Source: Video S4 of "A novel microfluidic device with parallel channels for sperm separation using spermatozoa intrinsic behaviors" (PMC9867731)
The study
The authors build a microfluidic chip meant to sort human sperm by their own swimming behaviour. Semen diluted 1:2 in human tubal fluid medium is pumped through four parallel main channels. Hollow obstacles along their walls open into narrow curved channels (designed 90 µm wide, 100 µm deep) that lead to target reservoirs.

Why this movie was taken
It is the second of two movies showing the inside of a narrow curved channel, between the main channel and a reservoir. It is a single panel of transmitted-light-type images with no fluorescent marker described; the channel is the band between two dark wall lines. The first and last frames show different stretches of channel, so the view shifts during the movie. Recordings were made at 30 frames per second with a Dino-Lite microscope at 700X; the injected flow rate, playback speed, elapsed time and scale bar are not given for this file.

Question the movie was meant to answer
How do sperm behave inside the narrow curved channel, including in relation to its walls?

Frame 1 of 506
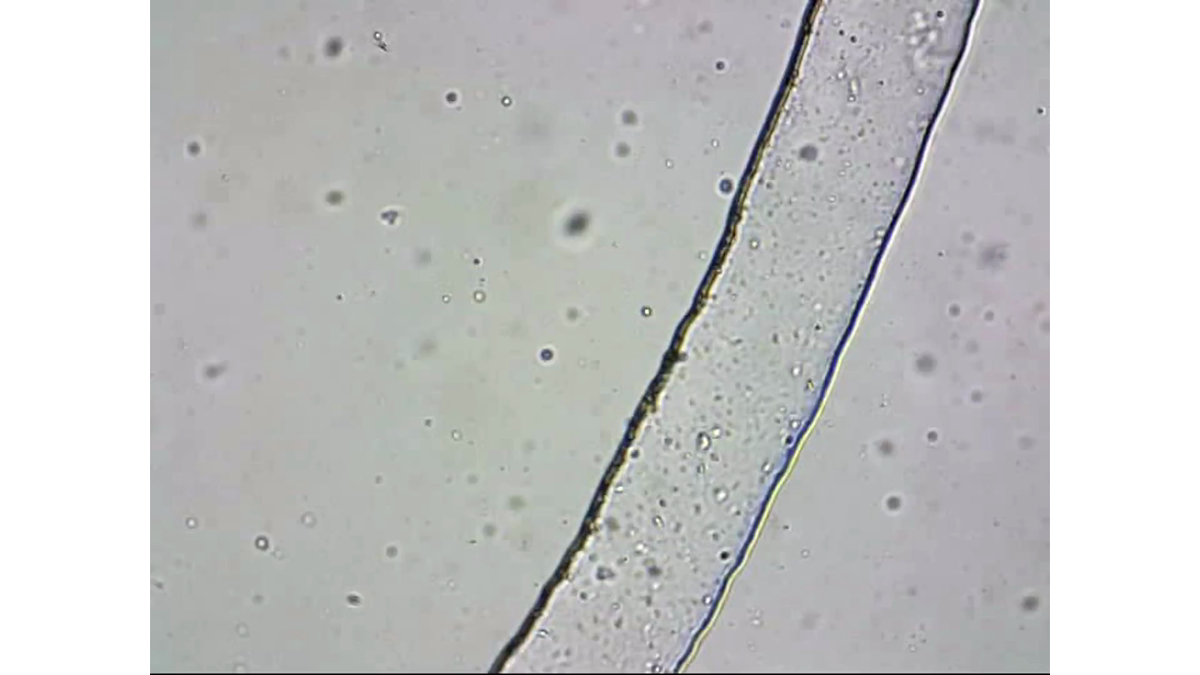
Human sperm are being tested here on whether they can carry themselves through a narrow side channel toward a collection reservoir. Each cell has a flattened head about 5 µm long carrying the DNA, a midpiece packed with mitochondria, and a flagellum of roughly 45-50 µm, in which ATP-powered dynein motors slide microtubules to produce the beat. At this scale viscosity dominates, so a sperm that stops beating stops at once and then moves only with the fluid. In other microchannel studies, motile sperm gather at walls and follow them, and in moderate shear they turn to swim upstream. Dead cells and debris do neither, and a chip can exploit that difference for sorting.

The channel between the two wall lines, designed 90 µm wide, already holds a mixed suspension. Small bright ovals, probably sperm heads, lie among finer granules that could be seminal debris or material on the channel surfaces. They are spread across the lumen with no clear build-up along either wall, and flagella are not resolved. The spots outside the walls, including those in the close-up, lie outside the sperm's path and are probably chip defects or dirt. One still frame cannot tell swimming from drifting or stuck cells, nor show flow direction.

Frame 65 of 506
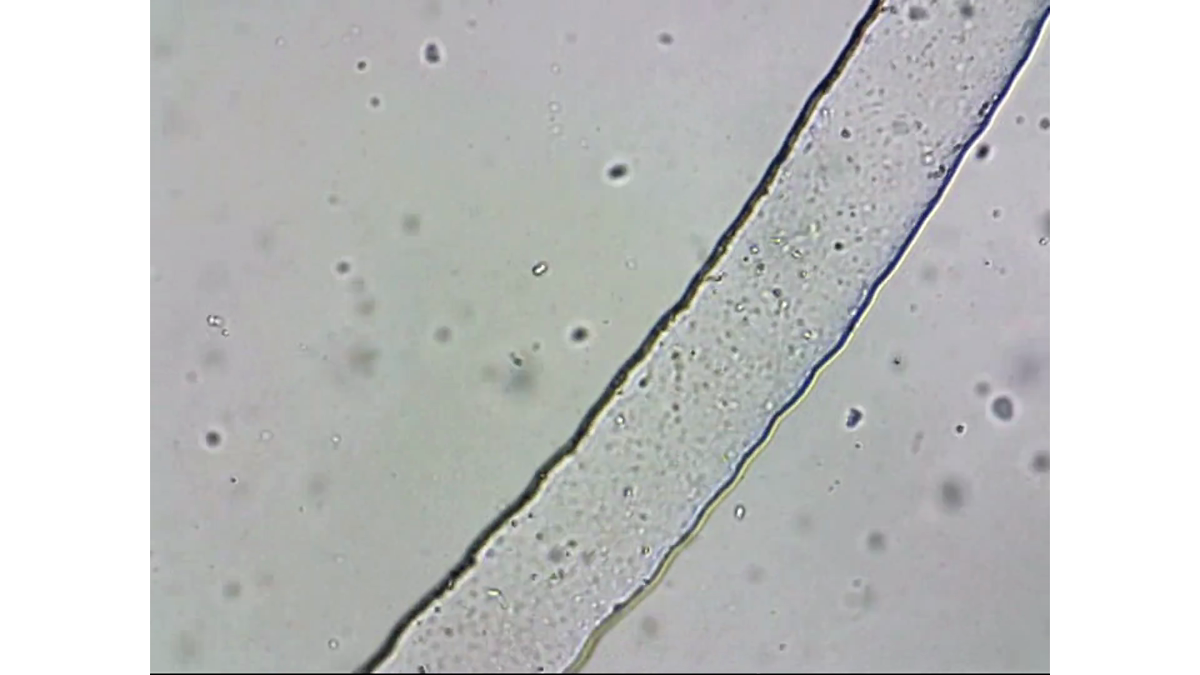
Sperm are already swimming along both walls of this stretch, in both directions. Most bodies in mid-lumen keep pace with a notch in the wall and with marks in the surrounding chip, so their apparent travel comes only from the moving view. They are probably stuck or settled cells, debris or surface defects.

Against those same landmarks, small dark bodies slide steadily along the walls. One hugs the outer wall of the curve and advances about 65 µm into the newly revealed stretch in 51 frames, or roughly 35-40 µm/s at real-time playback and a 90 µm channel width. On the same wall another runs the opposite way, covering about 30 µm at a similar speed; more do so on the inner wall.

Opposite courses on one wall cannot come from one current, so flagellar propulsion is the likely motor, although no tail is resolved. In other microchannels sperm also hug walls and the edges where walls meet (PMC4876399), because swimming turns the head toward a nearby surface and holds it there. Constant refocusing makes the mid-lumen granules hard to follow, so other swimmers may be missed there.

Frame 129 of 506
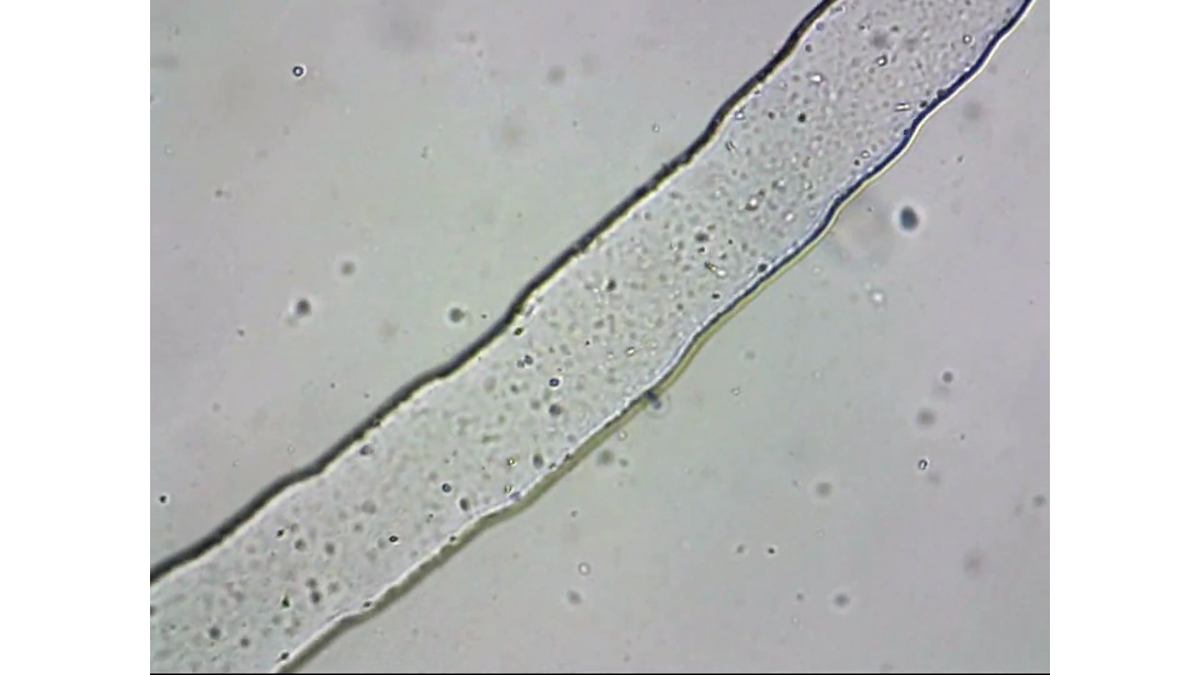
Sperm swim along both walls and through the lumen here, while many bodies around them stay fixed. An elongated bright body, several round, ringed ones and a small dark body beside a bump on the inner wall hold station with the walls and chip marks, so they are probably stuck cells, debris or defects.

On the inner wall of the curve a small dark body keeps within about 8 µm of the wall and runs roughly 90 µm into the newly revealed stretch by frame 105, at nearly 70 µm/s if playback is real-time. Another on that wall comes the other way at about 40 µm/s, so the two pass. On the outer wall one covers nearly 80 µm at about 55 µm/s, and later two more cross there in opposite directions. In mid-lumen a swimmer advances at about 85 µm/s.

The two-way traffic argues against a shared current and for flagellar propulsion. Long runs close to a curved wall are what boundary-following predicts, and they last too long to be chance parallel courses.

The new stretch holds more dark, round bodies, but that is a difference between places, not accumulation over time.

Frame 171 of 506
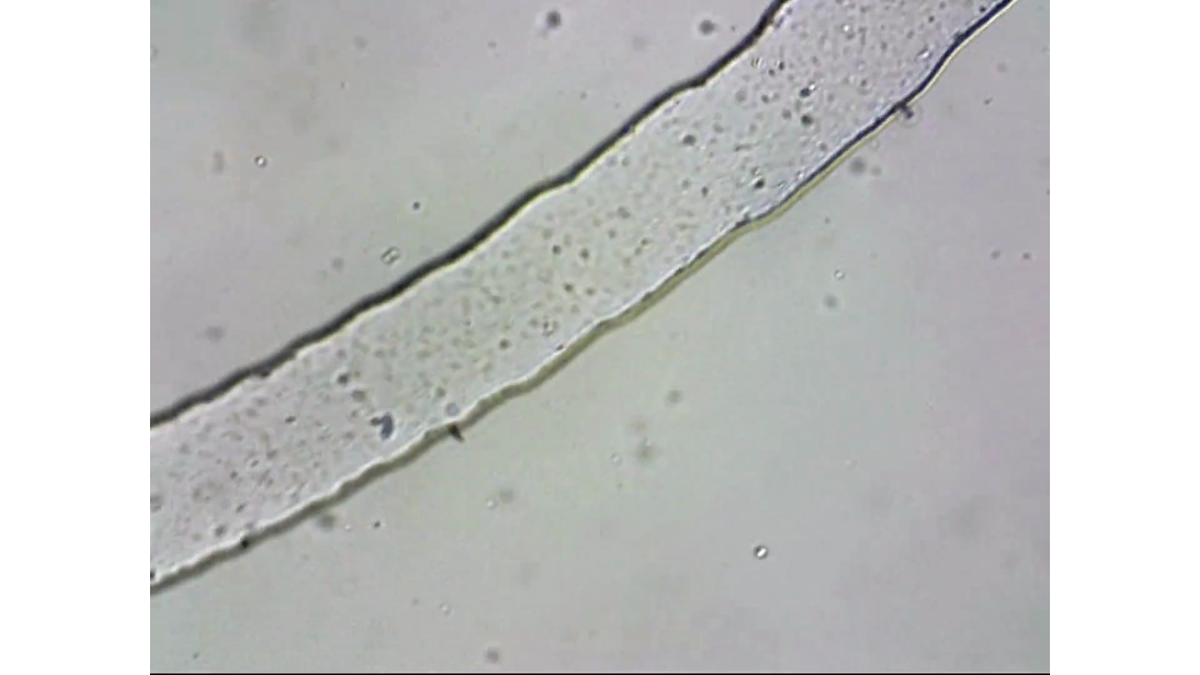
Sperm continue to swim both along the walls and across the lumen. One small, glinting body steadily pulls away from a similar body beside it and from a paired mark in the chip outside, so the moving view cannot explain its travel. It heads into the newly revealed stretch, angling toward the wall that bears a dark spike. It covers about 40 µm, or 30-40 µm/s at real-time playback, a normal human sperm speed, and probably ends within about 8 µm of that wall. Its changing glint would fit a flattened head rolling as the flagellum beats, though no tail is resolved.

On the spiked wall, another small body runs the other way for about 70 µm at roughly 65 µm/s without leaving the wall, while a third on that wall goes forward at about 45 µm/s. Opposite courses on one wall argue against bulk flow.

Several soft bodies elsewhere creep at only 10-25 µm/s, slow for a progressive sperm. They may be weakly motile cells or cells swimming partly in depth. The large dark body near the spiked wall shows no progressive travel and is probably debris.

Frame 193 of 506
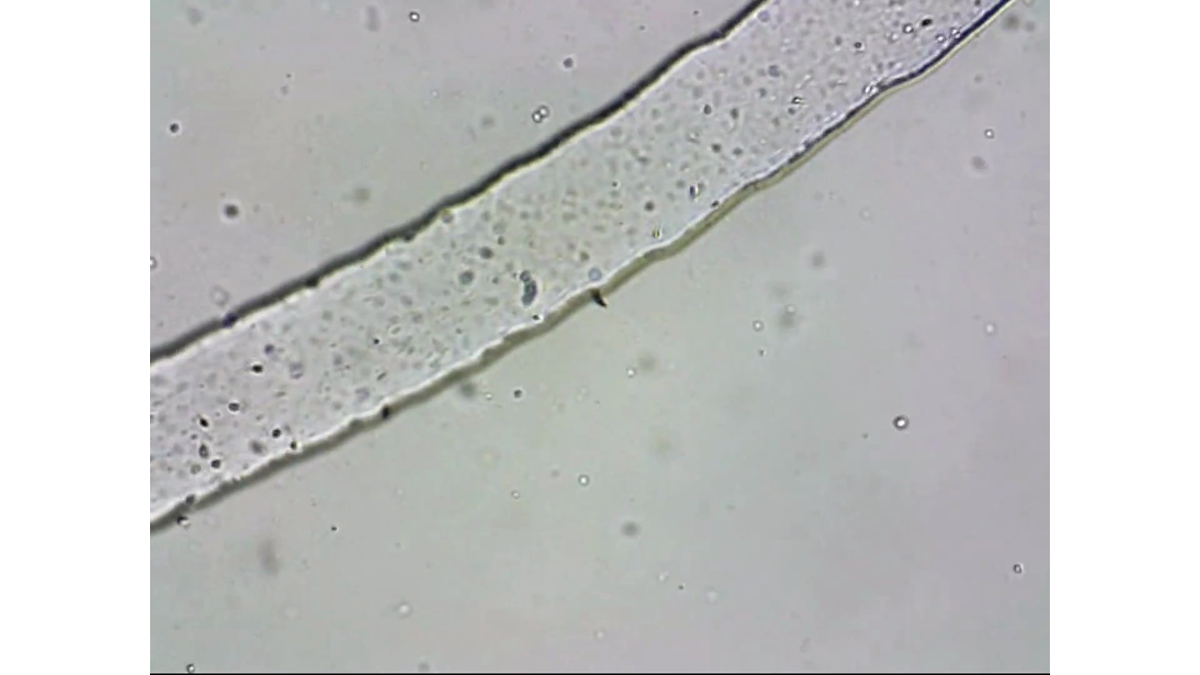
A sperm swims out of mid-lumen and meets the spiked wall. It starts behind the large stationary dark body, closes the gap while a similar speck nearby holds station, and moves at roughly 80-100 µm/s at real-time playback, brisk for a human sperm. It heads back toward the stretch already viewed, slants across the lumen and ends within a few µm of the spiked wall. A straight swimmer in a curved channel must meet a wall sooner or later, and this is how cells are probably recruited to it.

Other small bodies already travel along the walls. One follows the spiked wall into the newly revealed stretch at nearly 60 µm/s, another follows the opposite wall the same way at about 25 µm/s. Their direction is opposite to that of the first cell, so a single current does not explain them and dynein-driven flagellar beating is the likelier motor, although no tail is resolved.

Many dark, compact bodies entering view keep their places and are probably stuck cells or debris; refocusing early in the interval makes many appear sharper, so they are not new arrivals.

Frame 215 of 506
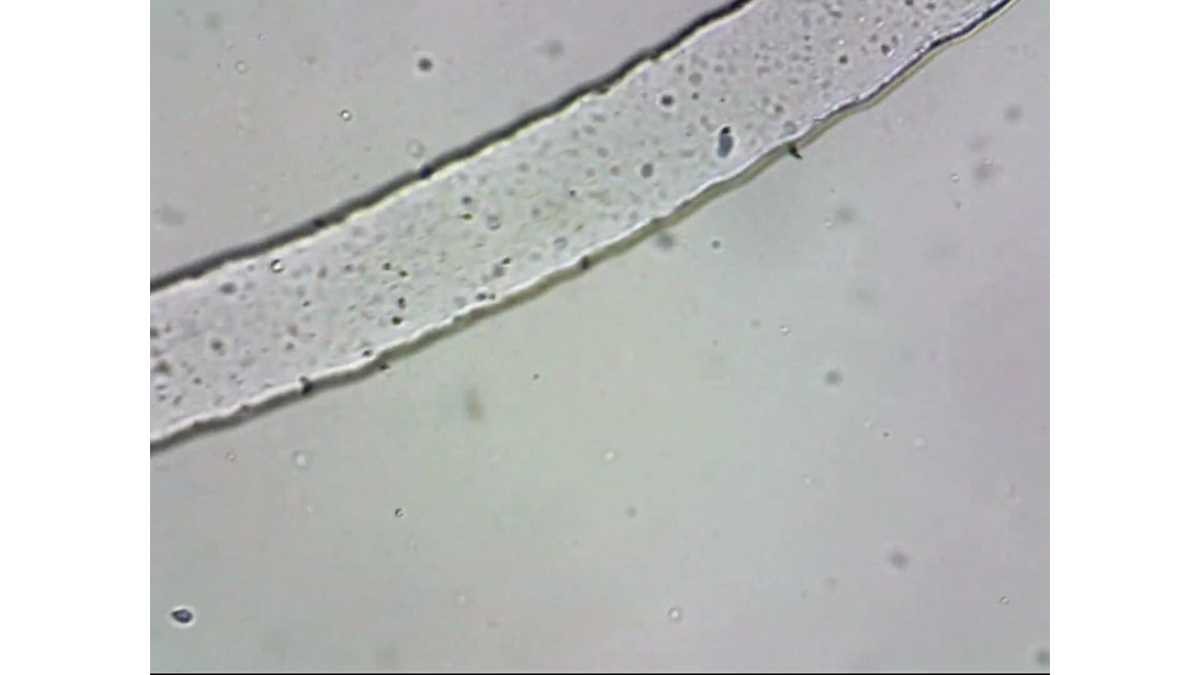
Sperm swim in opposite directions through this stretch, some in the lumen and some along the walls. Several are dark, compact bodies of the kind I called mostly stuck in the last note, so that label was too broad.

One starts near the spiked wall and heads back toward the spike, pulling ahead of a body fixed at the wall. The other, nearer mid-lumen, heads the opposite way, closing on and passing very near a stationary body. Each advances about 25 µm in 22 frames, or 30-35 µm/s at real-time playback. The first cell's distance from the wall grows from about 10 to nearly 20 µm, so being near the wall did not hold it.

Other cells are held. One keeps running along the spiked wall at nearly 60 µm/s, away from the spike's far side and into view, and slower ones track the same wall. On the opposite wall a cell follows at about 25 µm/s, with a much faster one, nearly 100 µm/s, ahead of it. Neighbours that hold station between them argue against a shared current; steady opposite courses fit flagellar propulsion, though tails remain unresolved. Motile cells are mixed with immotile cells or debris.

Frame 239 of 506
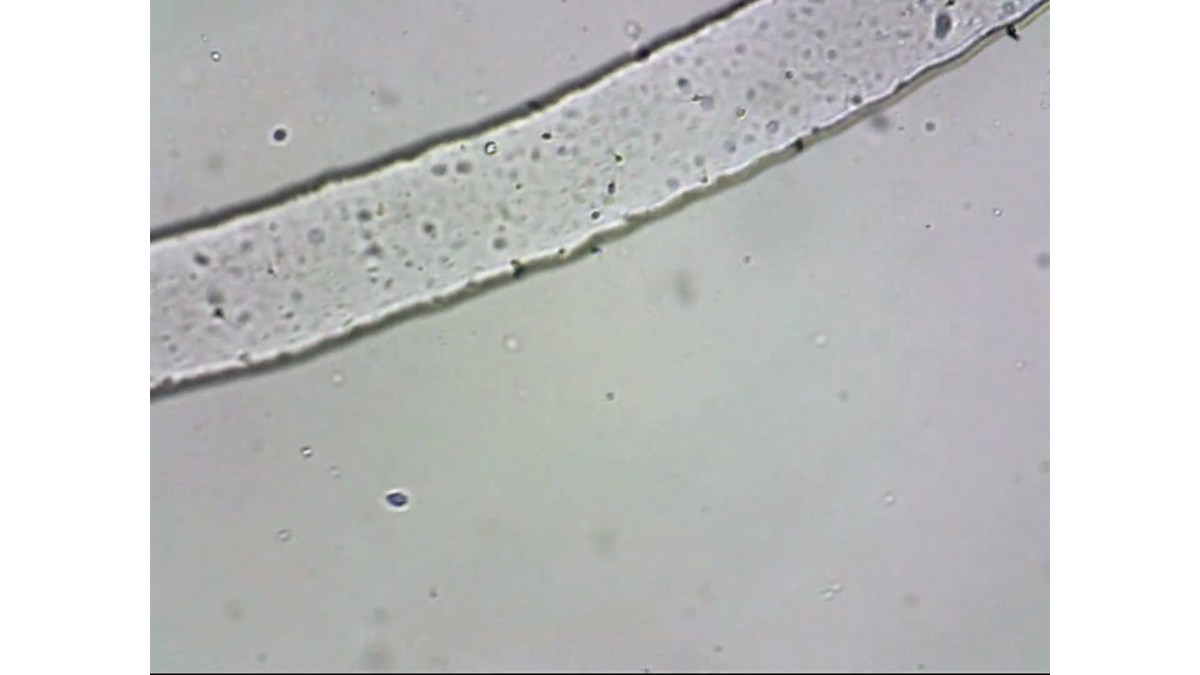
Two sperm run along the unspiked wall in opposite directions and pass each other. One heads into the newly revealed stretch, the other back toward the spike, each at roughly 100 µm/s at real-time playback, fast for human sperm. Both stay within about 10 µm of the wall, and both keep going after they meet near frame 228. A slower cell follows the same wall forward at 25-30 µm/s.

Cells of very different speed on one wall, some going each way, cannot be carried by one current. They fit flagellar propulsion with the wall guiding the direction, although no tail is resolved.

In mid-lumen a small dark body also crosses away from the spike toward the unspiked wall, and its distance from that wall falls from about 40 to under 20 µm. Such an approach can come simply from a straight course in a curved channel, because the wall bends across the swimmer's path.

The cell that was leaving the spiked wall continues slowly back toward the spike and deeper into the lumen. Most neighbours, including the row of rounded bodies and a ringed one by the unspiked wall, stay fixed to the landmarks.

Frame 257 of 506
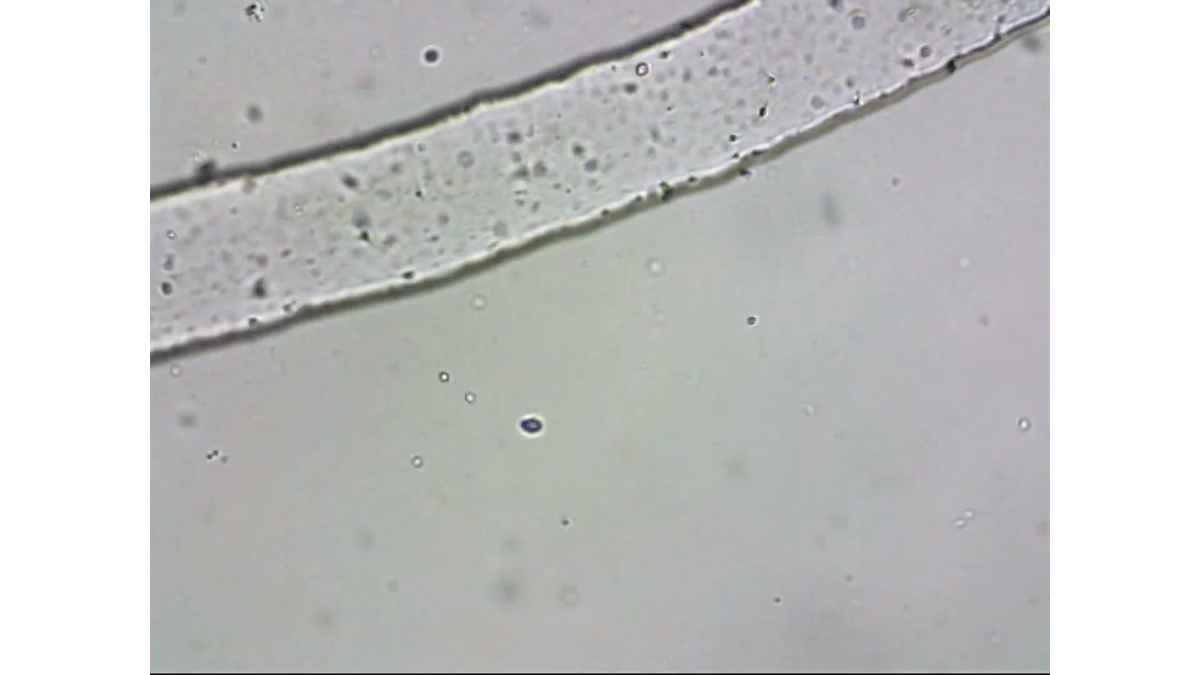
A sperm that was probably the one running forward along the unspiked wall now leaves it. This small dark body starts within about 8 µm of that wall, outpaces a slower body beside it and slants into the lumen, at about 90 µm/s at real-time playback, fast for a human sperm. Its forward run on that wall ends here, so wall guidance is not permanent; a small irregularity or a turn of the beat could release a cell.

A second swimmer starts nearer the spiked wall and also moves inward, covering about 40 µm in 18 frames and nearly reaching a stationary body. The two cross the channel in opposite senses while the row of rounded bodies stays fixed. On the unspiked wall another cell still runs back toward the spike, so a current does not explain the traffic and flagellar propulsion remains likelier, though tails are unresolved.

At the spiked wall a small dark body creeps about 10 µm along it toward the spike, at 15-20 µm/s, and a neighbour does the same. Both are slow but steady wall-followers, perhaps weakly motile cells.

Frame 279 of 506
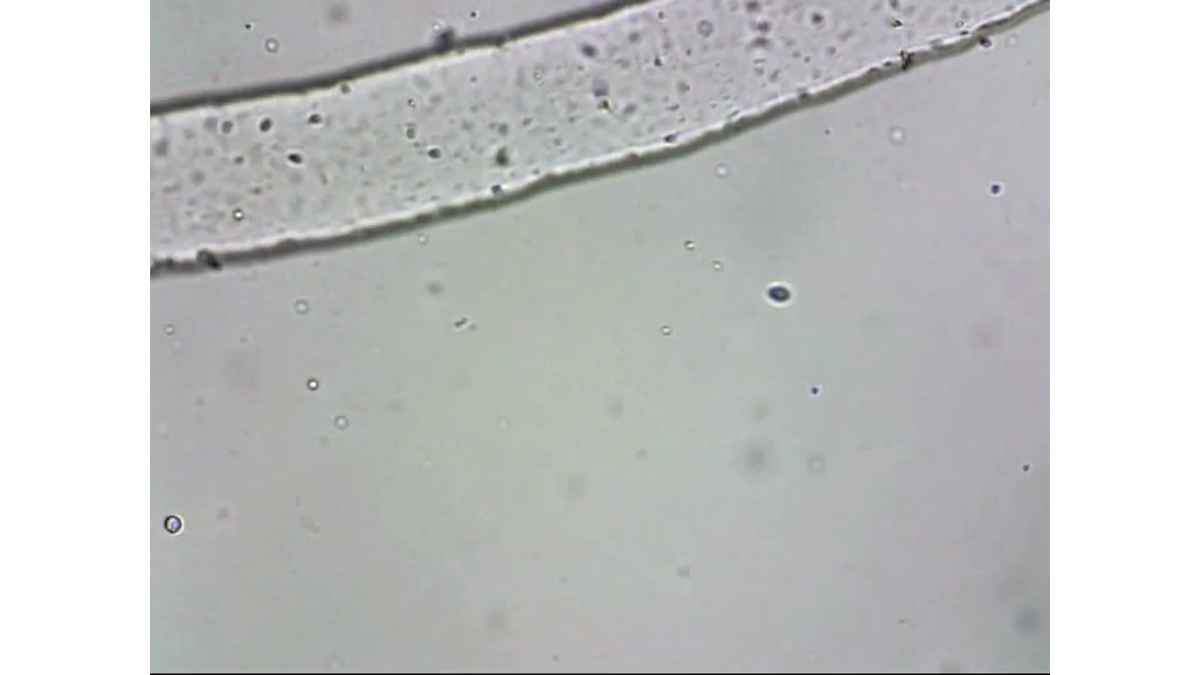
Several sperm swim along the spiked wall, in both directions. A small dark body starts near it, passes between that wall and a fixed dark body, and heads away from the spike. It covers about 15 µm in 14 frames, or roughly 30 µm/s at real-time playback, while staying within about 10 µm of the wall. Other small bodies on this wall also move forward, at about 20-30 µm/s.

The two creeping bodies on the same wall go on toward the spike at about 15-20 µm/s. Their steady advance, through refocusing and against fixed neighbours, makes them slow wall-followers rather than stuck cells. Cells moving both ways on one wall rule out a single current as the cause.

Another body, in mid-lumen, leaves two stationary ringed neighbours and heads toward the spike at 15-20 µm/s, slow for a progressive human sperm. Speed therefore varies severalfold among the moving cells, which may reflect a mixture of strong and weak swimmers, or cells that swim partly in depth. Tails remain unresolved.

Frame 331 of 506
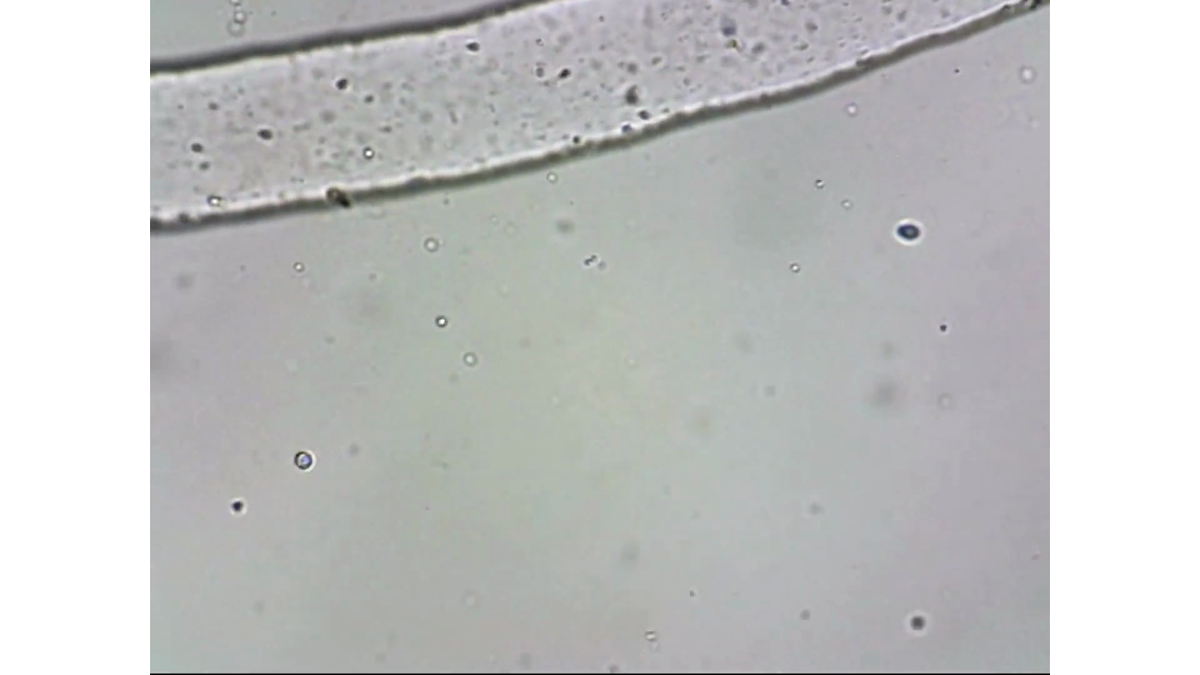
Sperm now show boundary-following clearly. One small dark body hugs the spiked wall from about frame 280 and runs past the notch toward the spike for nearly 190 µm, at roughly 110 µm/s at real-time playback, fast for a human sperm. On the same wall another runs the opposite way for about 120 µm at nearly 70 µm/s. Slower cells track this wall forward at 20-30 µm/s, and the opposite wall carries a few slow ones heading back.

Wall contact does not hold every cell. One leaves the spiked wall by the notch at about 80 µm/s, heads forward and ends some 40 µm into the lumen, passing an oncoming cell without obvious deflection. In mid-lumen another goes toward the spike at about 50 µm/s, passing a fixed ringed body, while a slower one, about 20-25 µm/s, travels the other way.

Much of this happens while the view is nearly still, so the moving view cannot produce it. Opposite courses among fixed neighbours strengthen the case for flagellar propulsion over flow, though tails remain unresolved.

